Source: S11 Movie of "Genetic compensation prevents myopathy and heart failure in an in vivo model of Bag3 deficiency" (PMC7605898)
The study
The authors work with zebrafish embryos carrying a CRISPR/Cas9-induced 19-nucleotide deletion in bag3, which encodes a co-chaperone linked to human heart and skeletal muscle disease. They examine heart and muscle in these mutants, alone or after morpholino (antisense) knockdown of other genes, including the related family member bag2.

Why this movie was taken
It is one of several heart recordings made to compare cardiac contraction between genotypes and injections. This embryo is homozygous mutant (bag3-/-) and was injected at the one-cell stage with a splice-blocking morpholino against bag2 (MO-bag2, 200 μM). Single panel, transmitted light, no fluorescent marker, so colours report no molecule; movies were recorded on a Leica DM IL LED microscope. Heart function in this experiment was measured at 72 hours post fertilization; the age of this particular embryo is not stated. There are no labels, clock or scale bar in the frames seen; frame interval and scale are not given. The file has 399 frames, about 175 distinct.

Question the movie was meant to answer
How does the heart contract in a bag3-/- embryo injected with MO-bag2?

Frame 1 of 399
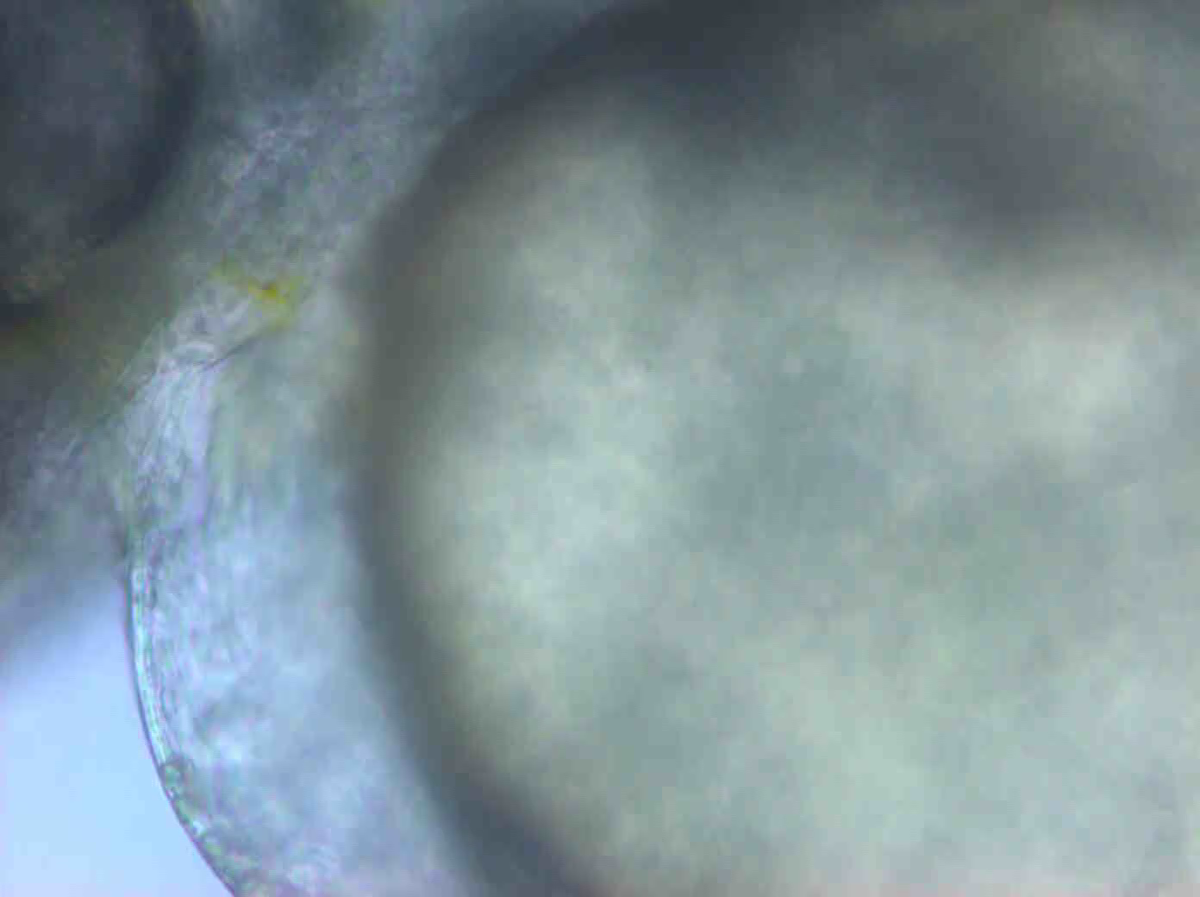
The embryo's heart lies in the pericardial cavity, the fluid-filled pocket between the yolk and the thin ventral body wall, just behind and below the eye. At about three days it is a two-chambered pump: the atrium receives venous blood across the yolk and contracts first, then the ventricle ejects blood toward the gills and head, with a valve between them limiting backflow. Each beat loads the sarcomeres of the cardiomyocytes. In other work, BAG3 couples Hsc70 and small heat-shock proteins at the Z-disc, so that force-damaged proteins such as filamin are cleared. This embryo lacks normal bag3 and has also received a morpholino against bag2, so the movie probes whether the heart can still contract when both family members are compromised, and whether bag2 might cover for bag3.

A single frame cannot show contraction. The pericardial wall stands clear of the yolk as a thin, smoothly bowed layer, and the space it encloses looks roomy. That may mean some fluid accumulation, but without a control it is only a possibility. Faint streaked tissue inside, densest toward the head, probably belongs to the heart, yet neither chamber's boundary is distinct in this unlabelled tissue. Rhythm, filling and ejection must be judged from motion.

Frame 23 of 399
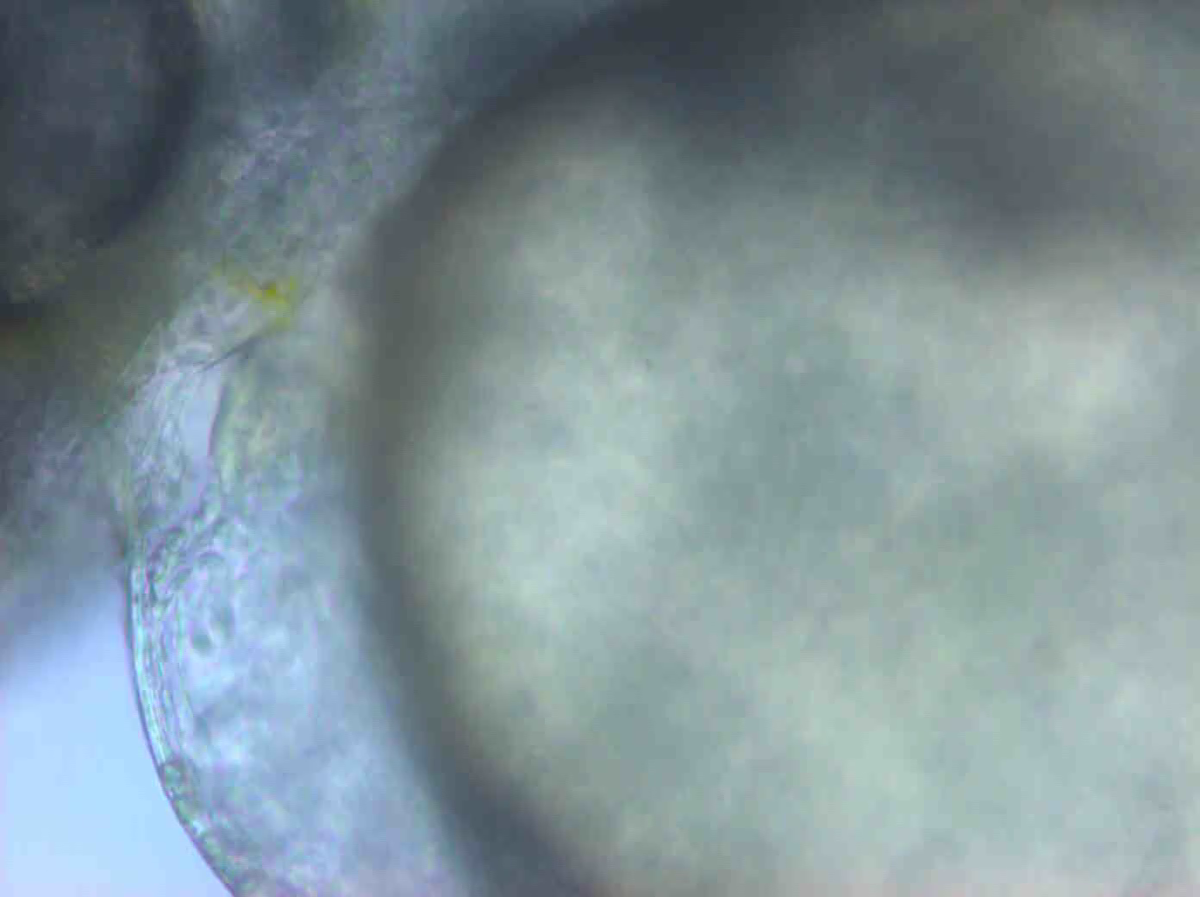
The heart moves, which shows that its muscle can still shift the chamber walls in this embryo. The interval holds only two different pictures of the heart. In the first, up to frame 6, the cardiac tissue is soft and poorly defined. In the second, from frame 7, a wall edge near the head is sharp and bent inward, layered contours crowd the ventral pericardial wall, and two dark, rounded, cell-like bodies lie just behind them, probably in the ventricle. The ventral pericardial wall does not move and the yolk margin draws back only slightly near the head, so this is movement of the heart rather than of the whole embryo.

The picture is then repeated to frame 23, so the stillness is not a diastolic pause. The step between the two pictures could be a contraction drawing the wall inward as sarcomeres shorten, or a relaxation moment in which the wall comes back into focus. Neither emptying nor the order of atrium and ventricle can be read from two positions.

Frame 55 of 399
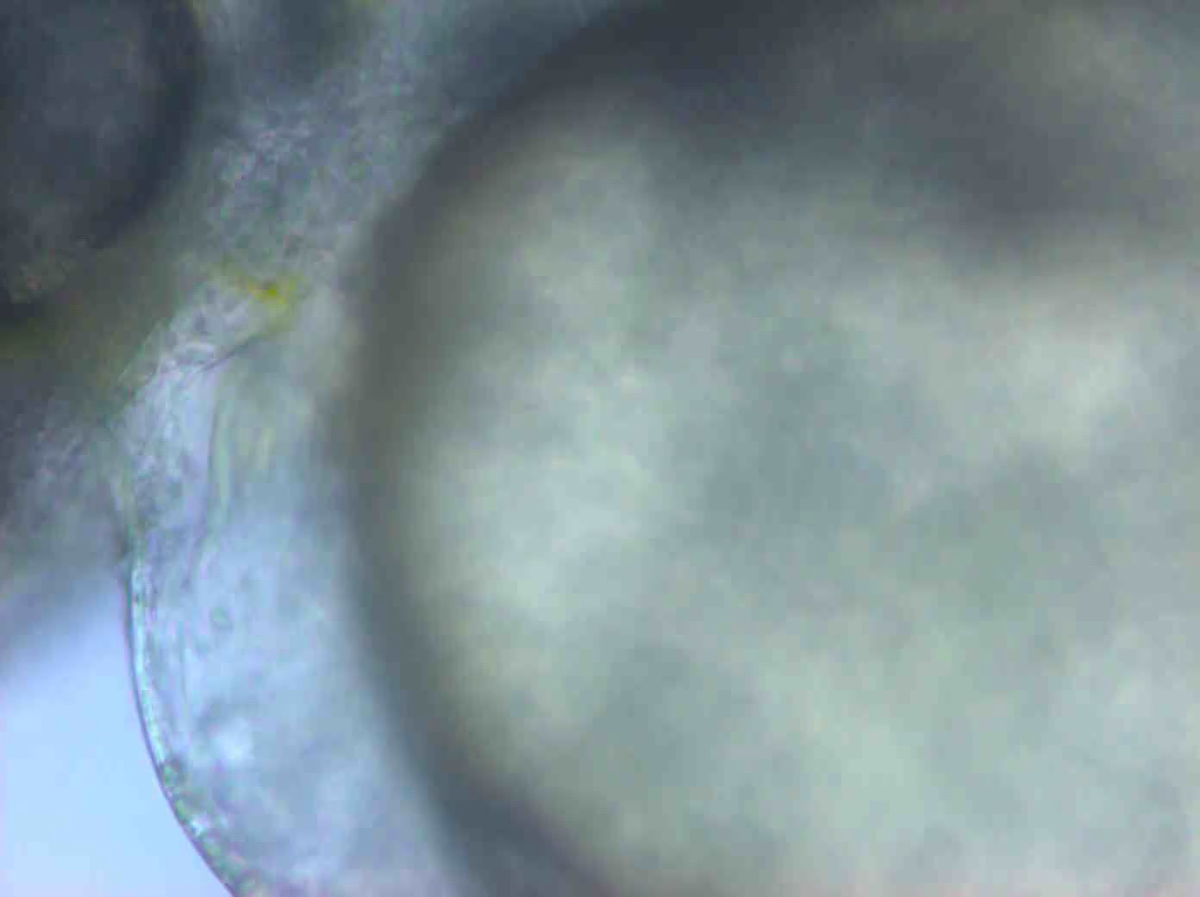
The heart passes through two further positions, so its muscle is cycling rather than stopping. From frame 24 the sharp inward bend of the wall near the head has opened into a smoother slope, while the two dark rounded bodies beside the ventral pericardial wall stay close to their places. From frame 39 the chamber region is smoother and paler, the wall edge runs straighter, one faint oval remains, and the yolk margin has advanced toward the heart.

That order, a bent wall, then a slope, then a smooth chamber with the yolk pushed forward, fits a change between systole and diastole. The crowded texture could be wall cells bunched by shortened sarcomeres, and the smooth state the same wall stretched thin by filling, but wall cells moving out of focus would look similar. The head-side wall edge hardly shifts while the yolk advances, so the yolk is not simply pushed by the visible wall; another part of the heart, perhaps the atrium, may be changing volume. Each position is one picture held on screen, so my earlier idea of a resting phase has no support. Ejection remains unproven.

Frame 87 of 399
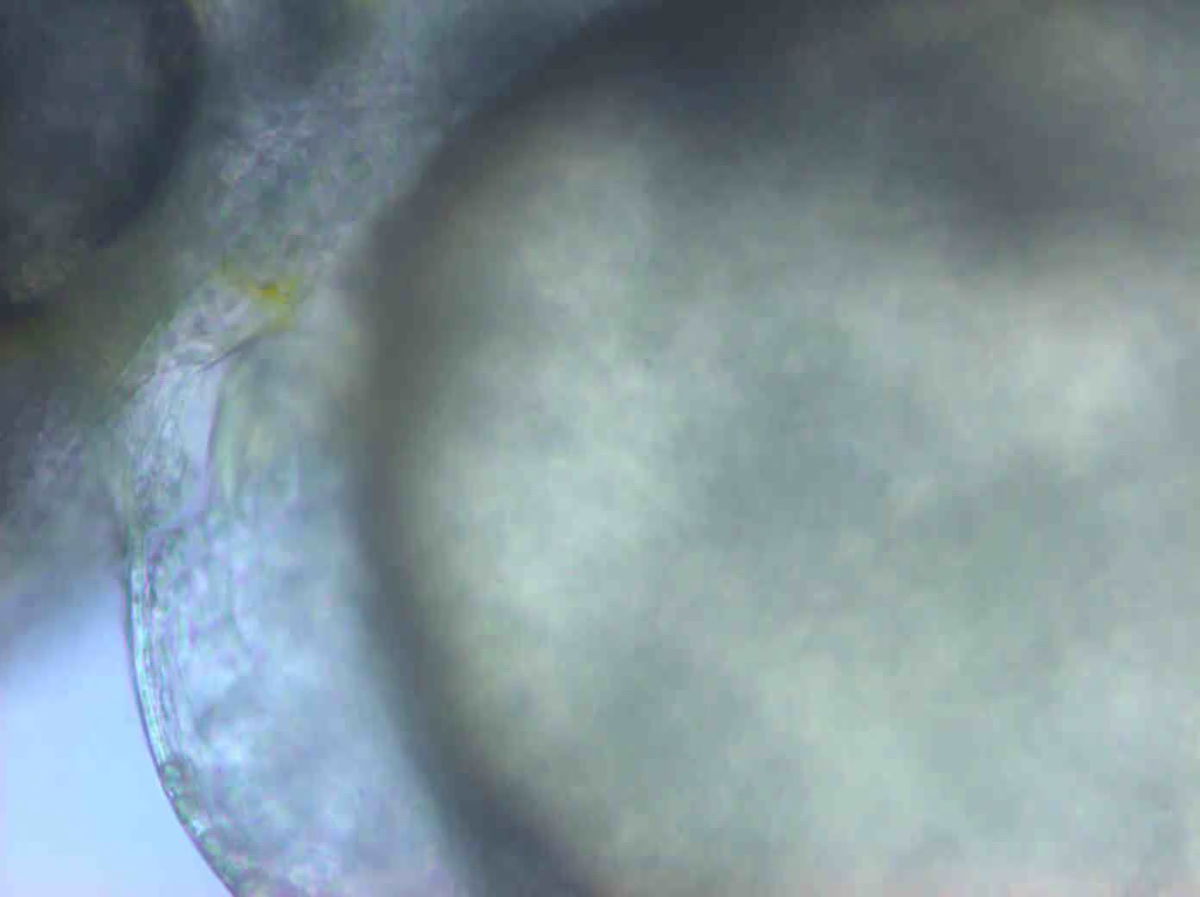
The heart returns to its crowded shape, so its muscle is repeating a contraction-relaxation cycle. From frame 56 the straight wall near the head has lost its definition, the head-side gap beside it is no longer clear, and the yolk still bows toward the heart. From frame 72 the inward-bent wall is back, the gap has reopened, contours line the ventral pericardial wall, and the yolk margin has withdrawn.

These are two single pictures held on screen, so the smooth state cannot be called prolonged, and blur from movement and a wall lying out of the focal plane explain its softness equally well.

The yolk bows during the smooth phase and retreats when the crowded shape returns, so cardiac volume or pull is probably transmitted across the closed pericardial cavity. The direction alone does not settle which state is systole: the margin could follow the atrium emptying and refilling, or traction from the ventricle. The reversible cycle shows that force generation persists, but not that ejection is normal.

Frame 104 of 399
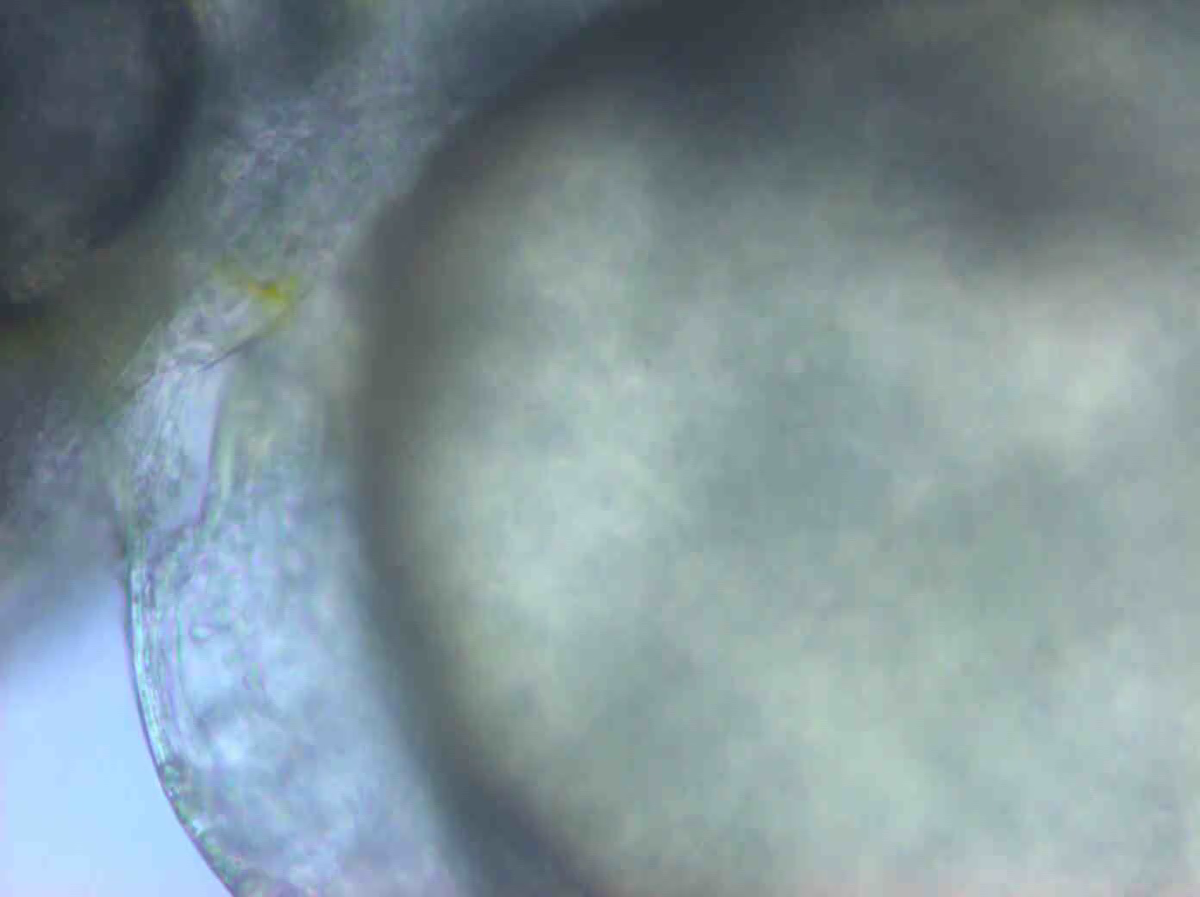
The heart keeps moving, but over this interval its wall shifts within the crowded state and does not return to the smooth one. From frame 88 the wall edge near the head bends sharply toward the ventral pericardial wall, and small ring-like contours sharpen in the chamber region. At frame 104 the bend has relaxed into a smoother slope, while the yolk margin stays withdrawn.

The same order, bend and then slope, was seen between frames 7 and 24, so this is probably a normal stage of the cycle rather than a weak or incomplete beat. It could be a contracted ventricular wall beginning to lengthen, as excitation that spread through gap junctions dies away.

One ring beside the ventral wall lies in almost the same place at frames 88 and 104 while the cardiac edge moves. It may be an attached cell, or a blood cell lying in nearly still blood between two phases of flow. Each position is a single picture, so the holds cannot be equated with diastole or an arrhythmia. Clear ejection is not visible.

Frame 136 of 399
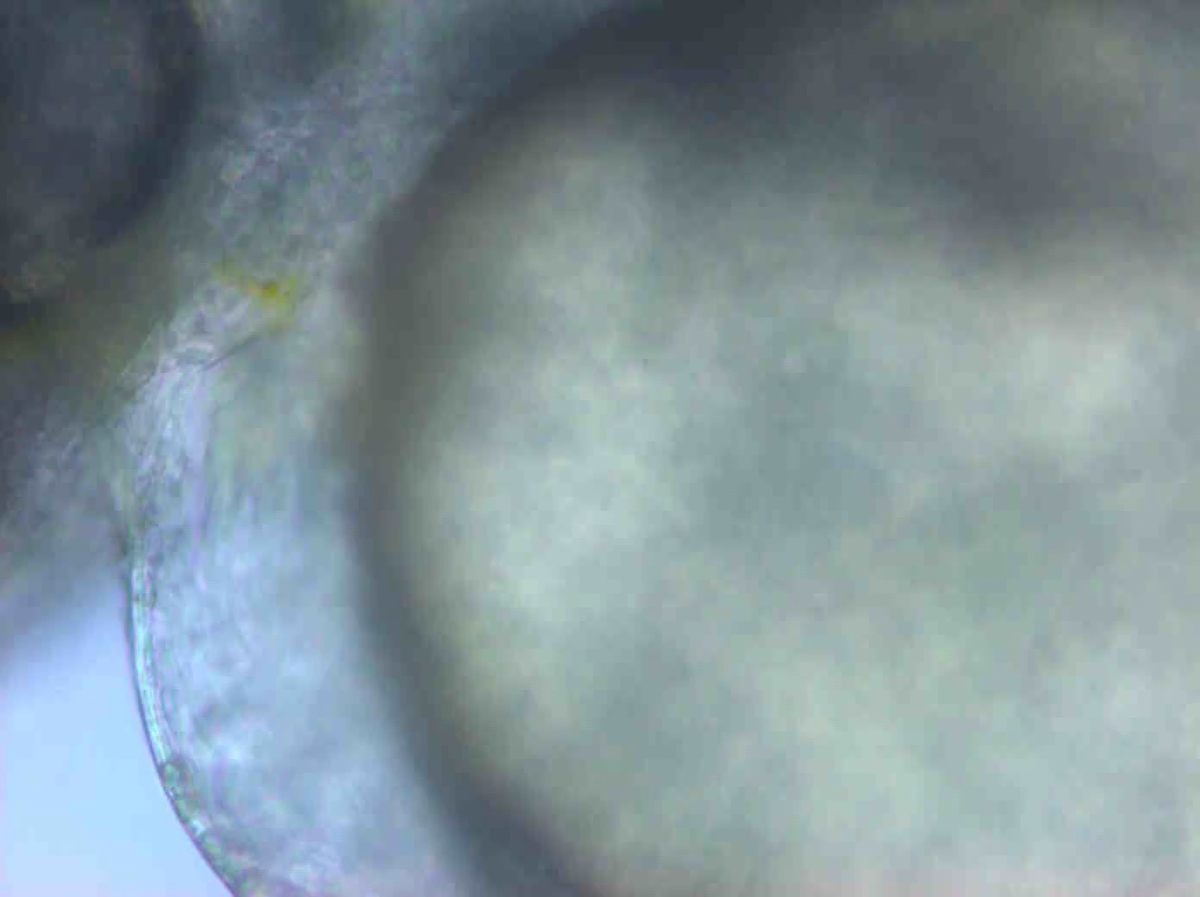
The heart enters its smooth state a second time and then begins to leave it, so the muscle is going through a repeated mechanical cycle in this bag3 mutant with bag2 also targeted. The sloping wall and granular contours last through frame 120. From frame 121 the wall edge is lost, the head-side gap has closed, and the yolk margin bows toward the heart by about a fifteenth of the cavity's depth. At frame 136 a straighter, faint wall edge is visible near the head, the tissue beside it looks streaked, and the yolk has gone back fully along the lower part of the cavity but only partly near the heart.

This recurring link between wall shape and yolk position supports mechanical coupling: a chamber changing volume, or pulling on its attachments, probably shifts the compliant yolk surface. The yolk retreats before the crowded texture returns, so the two are not one event. Which state is systole is still unresolved.

The small ring fades with the heart's texture while the pericardial wall stays sharp, so it more likely lies in or on the heart than in the pericardial wall. Blood ejection cannot be followed here.

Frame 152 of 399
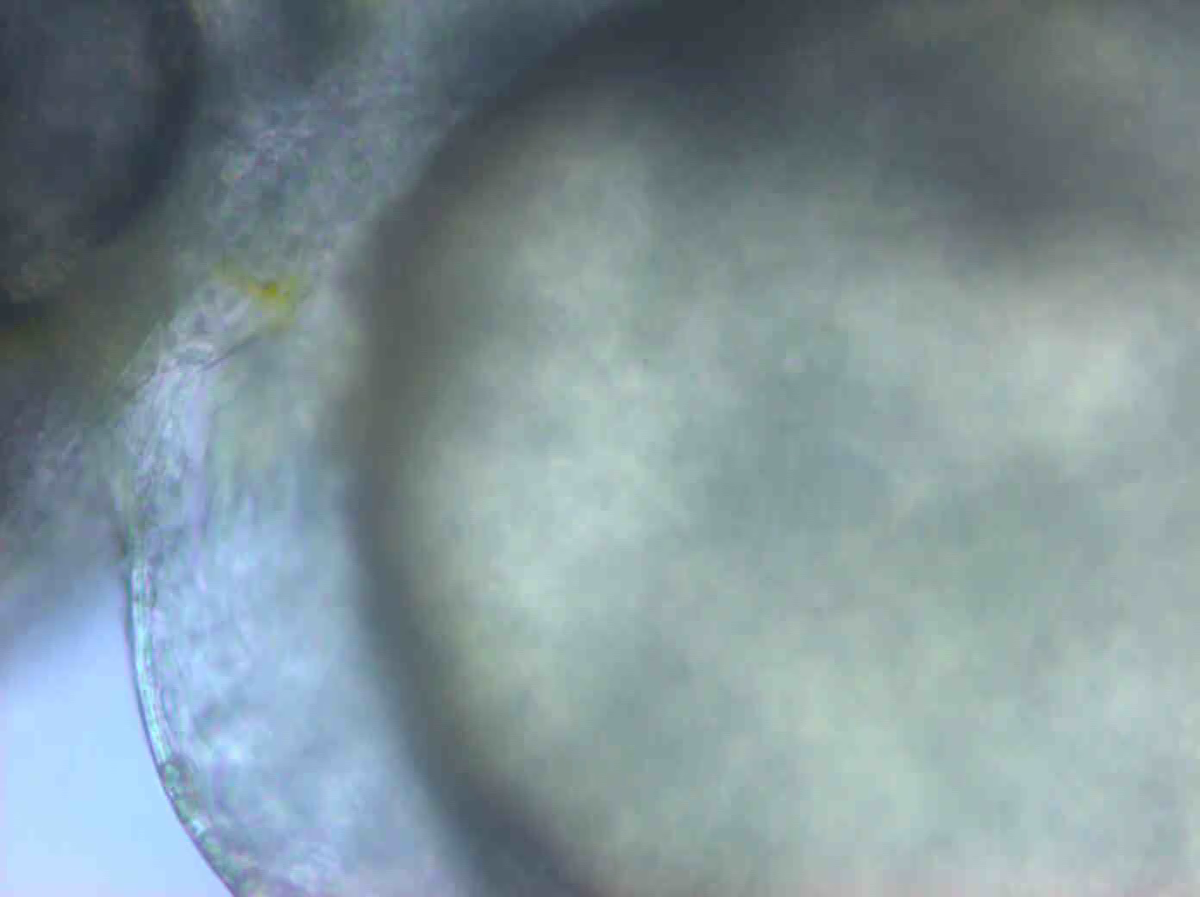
No new moment of the heartbeat is recorded over this interval: it repeats the picture that began at frame 136, with the faint, straight wall edge near the head, the streaked tissue beside it and a yolk margin that has already largely withdrawn. The stillness therefore carries no information about a pause, a slow rate or conduction block in this bag3 mutant with bag2 targeted.

The moment itself is informative. The wall edge is reappearing and the yolk has moved back, while the crowded contours are still absent, so the heart has been caught on its way out of the smooth state. The streaks could be wall tissue or blood moving during the exposure. If the crowded state is contraction, this would be its early part, when sarcomeres have started to shorten but the wall has not yet reached its tightest position.

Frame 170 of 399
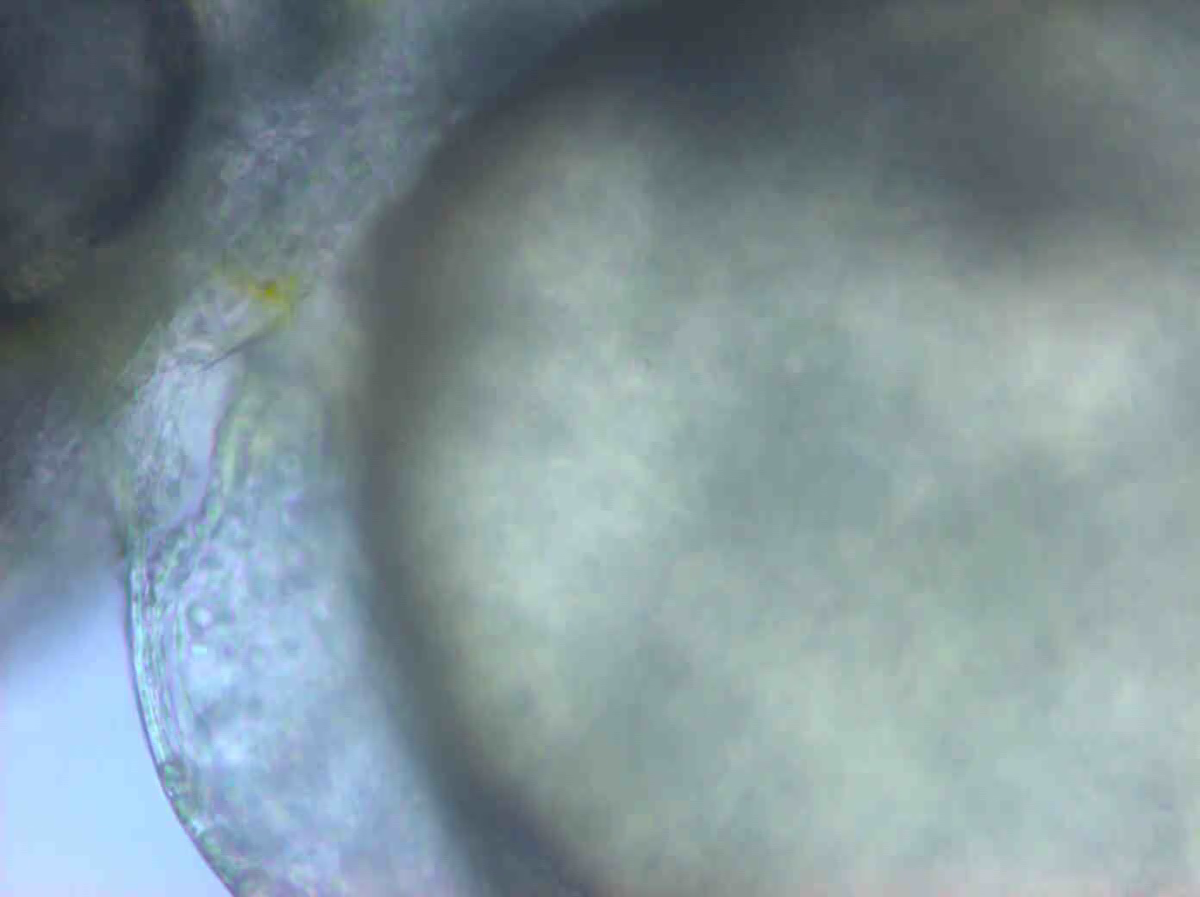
The heart completes its move into the crowded state for a third time, so its muscle is still driving a reproducible contraction-relaxation cycle. From frame 153 the faint straight wall has become a sharp, inward-bent edge, with layered contours packed beside the ventral pericardial wall. At frame 170 the bend has opened into a smoother slope, which meets the ventral wall around a clear pocket, probably pericardial fluid, on the head side.

The two-step change resembles both previous crowded phases, which favours successive stages of one normal wave. One region could be shortening while its neighbour fills.

A single large ring appears in the second step, where the first cycle at a similar stage showed two dark ovals. A cell fixed to the heart wall should look the same at the same point of each beat, so these are more probably loose cells, perhaps a few blood cells in the chamber, replaced or turned between beats. Systole still cannot be assigned, and ejection is not visible.

